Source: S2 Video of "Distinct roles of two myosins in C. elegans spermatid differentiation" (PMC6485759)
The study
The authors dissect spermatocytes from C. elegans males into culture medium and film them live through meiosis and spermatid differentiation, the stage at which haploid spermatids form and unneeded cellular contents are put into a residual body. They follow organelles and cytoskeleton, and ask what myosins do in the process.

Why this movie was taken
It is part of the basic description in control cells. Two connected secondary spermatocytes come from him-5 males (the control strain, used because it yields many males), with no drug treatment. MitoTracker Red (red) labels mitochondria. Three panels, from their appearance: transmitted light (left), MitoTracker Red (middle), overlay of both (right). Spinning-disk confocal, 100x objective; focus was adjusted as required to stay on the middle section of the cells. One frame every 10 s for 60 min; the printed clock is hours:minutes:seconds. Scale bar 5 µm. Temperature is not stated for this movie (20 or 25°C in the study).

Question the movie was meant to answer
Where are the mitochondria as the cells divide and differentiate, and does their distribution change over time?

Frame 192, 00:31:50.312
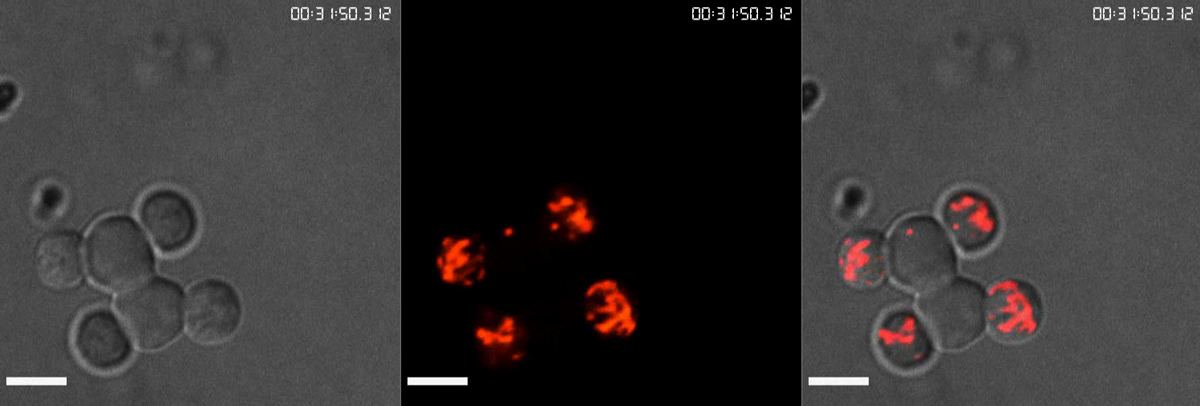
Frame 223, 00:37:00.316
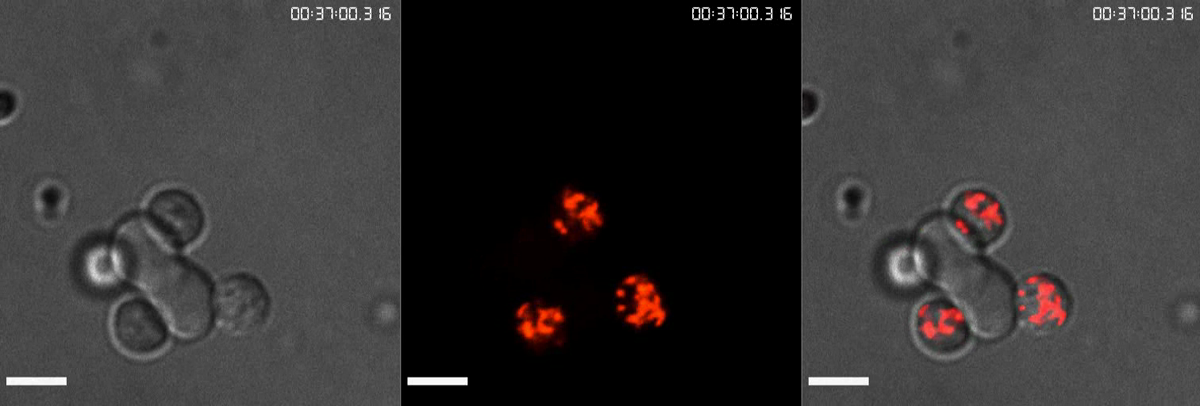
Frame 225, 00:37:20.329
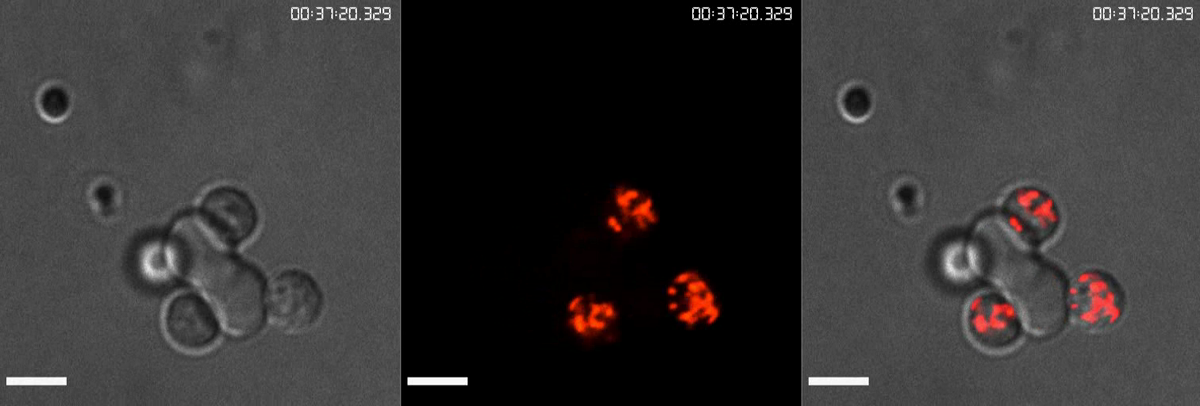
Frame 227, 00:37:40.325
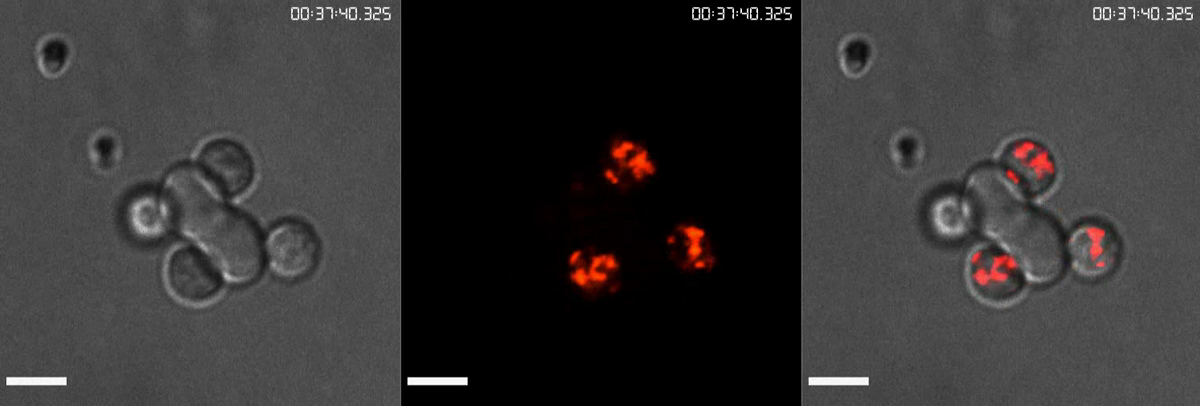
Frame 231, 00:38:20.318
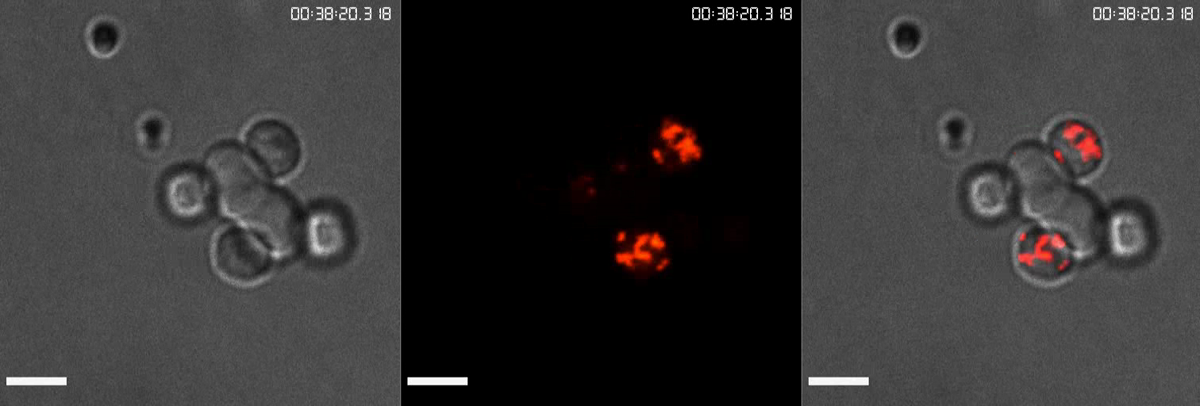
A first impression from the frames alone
The stray mitochondrion stays at one cortical site, near where the meiosis II furrow had been, even through residual-body fusion. Seen: one small mitochondrion lies at the free edge of the residual body, roughly midway between the two sister spermatids at 29-34 min and somewhat nearer one of them by 60 min. It never wanders into the interior, although the body merges with its neighbour and rounds up. A freely diffusing organelle in fluid cytoplasm should explore the body in half an hour. The site is on the same free side as the earlier furrow notch. Inference: it was trapped in the ingressing furrow and is anchored to the cortical actomyosin or membrane, so escape from sorting could be caused by furrow capture rather than random loss.

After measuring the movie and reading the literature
Stray mitochondrion lingers near residual body's edge
In the one movie that can show it, one mitochondrion left behind in the discarded cell fragment stays on the same side near its edge for half an hour, but it sits slightly inside the edge and drifts toward one sperm cell, and its capture by the division furrow was not seen.

First, what cannot be tested: there is one stray in one control movie (n = 1), one plane, no cortex marker, and no other particle in a control residual body to compare with.

When C. elegans spermatids separate from their residual body, mitochondria should leave with the sperm. In this movie one does not. The first reader proposed that the meiosis II furrow caught it and that it is pinned to the cortex.

The stray is real: a compact spot detected in 182 of 195 frames from 167 onward (corrected), moving with the cells and fading on defocus. It stays on the same free side of its half of the body through fusion with the neighbour and never enters the centre. Two parts of the description fail. It is not at one site: its position between the sister spermatids is steady (0.45-0.48) for frames 170-200, then falls to 0.33-0.34, about 1.4 um toward the left sister, while its distance from the sharp top sister grows from 5.2 to 6.5 um. And at frames 169-210 it lies mostly 1.2-1.5 um from the outer optical halo (outliers 0.51 and 1.69), by my estimate about 1 um inside the membrane. Over the last 12 min it moved 0.8 um, more than two reference dots in a spermatid.

Furrow entry was not seen. The spot rises into focus at frames 162-168; faint earlier haze lies on the left-spermatid side, though it may be stray spermatid light. In the sister cell a mitochondrion lay between the spermatids at about 124-144 and seems to rejoin one by 157, an inference through defocus.

Other movies weaken the fixed furrow anchor. NMY-2 and actin spread from the furrow along the margin. In one nmy-2 mutant movie many mitochondria persist near edge and necks (by eye); this argues against a need for normal myosin II but would also fit a myosin-independent edge tether.

I favour a leftover mitochondrion in cytoplasm rich in actin and microtubules, drifting as the fused body rounds. That cause is untested. A loose tether out of the plane remains possible.

The paper says mitochondria are excluded, yet Fig 1D prints this dot, unmarked, and Fig 3 counts 0-4 mitochondria in 95-100% of control bodies. Furrow recruitment in HeLa cells and cortical tethering in yeast are known elsewhere. What is new is one track of one ordinary leftover. Stacks of several control cells with membrane and tubulin markers would decide.

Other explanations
1. Furrow capture then cortical anchoring (first reader; about 5%). For: same free side as the notch at frames 104-124, near mid-position at 170-206. Against: no spot seen at the furrow cortex before 162 (but it was out of plane, so this is weak); about 1 um inside the margin in focus; it drifts; NMY-2 spreads from the furrow along the free margin (S5), as does actin (S4), so that cortex is not a fixed small site. A looser tether, or an anchor above or below the plane, is not excluded (a further few per cent).
2. Entry through, or lagging at, the left spermatid neck (about 15%). For: earliest haze is on that side. Against: the haze may be out-of-focus spermatid light and compression blocks.
3. Microtubule-linked retention or transport toward the left junction (about 10%). For: late drift toward that spermatid; microtubules at the junctions. Against: rounding may explain the drift; no marker here.
4. Artefact such as debris or a hot pixel (<2%). Against: it moves with the cells through stage shifts and focuses and defocuses.

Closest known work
Nearest: PMC6485759 (source; opened): counts mitochondria left in residual bodies, more in nmy-2, returning late in spe-15; does not track one. Left as new: one track of one leftover. PMC3749163 (opened): mitochondria recruited to the HeLa cleavage furrow by microtubules, not actin; different cell, no lasting anchorage in a discarded body. PMC6829665 (opened): fission yeast mitochondria tethered to the cortex by Mcp5; different organism and purpose. PMC9713428 (opened): partition of mitochondria to sperm versus residual body in Auanema, microtubules at the sperm-residual body boundary; fixed cells, no strays tracked. PMC4228054 (Myo19; listing only, not opened).

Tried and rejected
First tracker lost the spot at frame 185; replaced by an anchored tracker. A bad anchor (frame 236, inside a spermatid) was found in an overlay and frames 224-239 redone. Halo distance was not measurable after frame 212. Automatic tracking of S11 strays failed (2 of 18 seeds lasted 15+ points at 30 s), so S11 is used by eye. The sister-axis profile for frames 126-142 picked the wrong sister and is not used. Intensities are compressed and may be contrast-scaled, so not used as amounts. The source paper was read in the same round as some measurements, before the last ones.

